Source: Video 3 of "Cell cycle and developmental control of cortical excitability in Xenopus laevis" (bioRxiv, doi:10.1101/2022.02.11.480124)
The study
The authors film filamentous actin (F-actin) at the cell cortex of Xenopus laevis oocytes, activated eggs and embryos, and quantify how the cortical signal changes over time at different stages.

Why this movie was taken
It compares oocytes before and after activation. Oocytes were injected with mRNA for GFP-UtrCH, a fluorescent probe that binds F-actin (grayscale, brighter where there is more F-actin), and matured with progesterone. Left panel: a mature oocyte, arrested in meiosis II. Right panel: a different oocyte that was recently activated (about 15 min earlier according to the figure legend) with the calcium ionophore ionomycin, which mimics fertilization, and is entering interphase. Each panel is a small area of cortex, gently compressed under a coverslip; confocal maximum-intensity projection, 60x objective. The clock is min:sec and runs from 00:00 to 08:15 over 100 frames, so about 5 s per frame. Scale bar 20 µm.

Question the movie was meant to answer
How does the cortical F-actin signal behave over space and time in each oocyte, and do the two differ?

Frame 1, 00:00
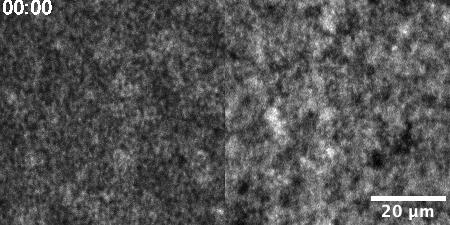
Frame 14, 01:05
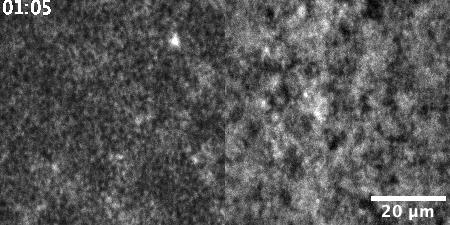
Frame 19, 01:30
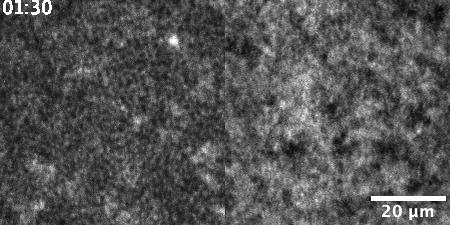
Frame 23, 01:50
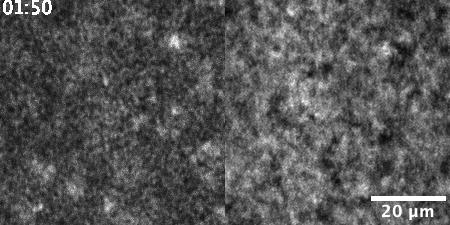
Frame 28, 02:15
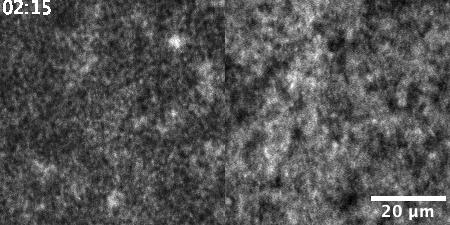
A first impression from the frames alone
After activation the whole cortex has rapid, weakly periodic F-actin turnover with only short-range spread; the arrested cortex changes at sparse fixed sites. Seen: activated domains and gaps form and clear over roughly 10-45 s everywhere in the field. Arrested foci keep their places for minutes. The notes' measurements give a tendency to return after 55-60 s and to reach cortex 6-10 µm away within 20-30 s. Established: excitable Rho-actin waves occur in activated frog eggs and embryos. Inference: shortly after activation the cortex may be in an intermediate regime, cycling locally without organised waves. There is one cell per state and no Rho probe.

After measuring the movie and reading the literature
Activated frog egg cortex pulses about every minute
About 15 minutes after one frog egg was artificially activated, actin in the filmed patch of its surface built up and fell apart about every 55-60 seconds and spread several micrometres in short waves, which the resting egg did not show; the source paper already reports this beat.

What could not be tested comes first. There is no Rho probe and no cell-cycle manipulation, so cause and mechanism are untested. The main movie has one arrested and one activated oocyte.

Before activation a frog egg waits in meiosis II with a quiet cortex. In the egg filmed about 15 minutes after ionomycin, F-actin across the field assembles and clears about once a minute. The local signal is anticorrelated at 30 s and returns at 55 s in 4 of 4 quadrants, far above red-noise nulls (0.32 against 0.046). The arrested panel shows no return. Its bright spots stay: 69% remain after three minutes, while only 22% of activated ones remain after 20 s. A weak arrested rhythm would escape the autocorrelation; injection needed 40% of the activated amplitude to reveal it, and band power limits any hidden rhythm to about 18%.

Across the paper's movies the rhythm appears in 3 of 3 activated oocytes, 1 of 1 embryo and 0 of 2 arrested records. Movie 4 is the best control, since one oocyte is seen before and after. It passes in 9 of 9 windows from 12 minutes on, including when brightness is back near its starting value. Three results limit this: Movie 4 shows no clear return at 6-15 minutes, Movie 6 loses it in mitosis by my test, and Movie 2 is unsuited to testing it.

The interpretation is partly right. Correlation moves outward from 7 to 13 µm between 20 and 45 s, exceeding non-propagating surrogates in 4 of 4 activated quadrants and 0 of 4 arrested ones. Values are tiny, but the activity is not purely local cycling. It is less organised than in one later activated oocyte. A distinct intermediate regime is not shown.

The source paper already has the finding: 58±6 s in three activated oocytes, absent in three mature ones, with kymographs and autocorrelations in Figure 2A-A'', and later period and amplitude in Figure 2B'. Short pulses and turbulence with periodic timing are published for frog oocytes expressing Ect2 and RGA-3/4 (PMC9206115).

What remains is small. In one oocyte, non-rhythmic turnover may come first and domains may then grow, from 1.4 to 1.9 µm half-width; but the between-frame estimate first fell from 1.8 to 1.3 µm, while the cortex was still settling. That is a lead at about 12%. The observation is real, already reported and of low interest.

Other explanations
(a) Distinct non-propagating intermediate regime: about 5%. For: small domains, weak correlations, and a 6-15 min stage in Movie 4 that changes faster than before activation but has no rebound (1 oocyte). Against: propagation in 4 of 4 quadrants at the stage of this movie. (b) Display, focus or bleaching artefact making the rhythm: about 1%. For: different cells, correlated pixel noise. Against: global fluctuation 5% of local SD; in Movie 4 the rhythm passes at mean 70, close to 64-67 before activation. (c) Red-noise turnover mistaken for a rhythm: about 1%; rejected by nulls in this panel and 9 of 9 later Movie 4 windows. (d) Same rhythm, weaker, in the arrested oocyte: not excluded below about 18% amplitude; no positive evidence.

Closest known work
Nearest: source preprint 10.1101/2022.02.11.480124 (opened): same movie, contrast and period, in three plus three cells. What is left: only the measured short reach of propagation here. PMC9206115 (passages opened): flickers, short-lived pulses and turbulence with periodic timing in immature frog oocytes with Ect2 and graded RGA-3/4; similar kind of regime, but induced by overexpression and seen with Rho probes. PMC10918254 (passages opened): propagating Rho-dependent F-actin patches in activated and fertilized frog eggs. PMC4905281 (passages opened): Rho/F-actin excitable model. Bement et al. 2015 not opened, known only through these.

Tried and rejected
Rejected: global flicker, red noise, standing oscillation (all for the activated panel), brightness mismatch. Withdrawn from my first version: a Movie 4 rhythm from 6 min (no rebound before the 12-18 min window), and reach growing 2.1 to 3.5 µm (not noise-corrected; corrected 1.4 to 1.9 µm with an earlier fall). First-peak box periods also return 83-125 s in arrested records, so they are not evidence of rhythm alone. My rebound null is degenerate for the arrested Movie 3 panel (no trough before the search limit), so absence there rests on autocorrelation shape, band power and injection. A check gave no output and was redone as; 'M4 post' time labels in checks are wrong, checks follow the burned-in clock. Phase-defect counts include noise. Not possible here: Rho probe, Cdk1 manipulation, repeat cells at matched compression.

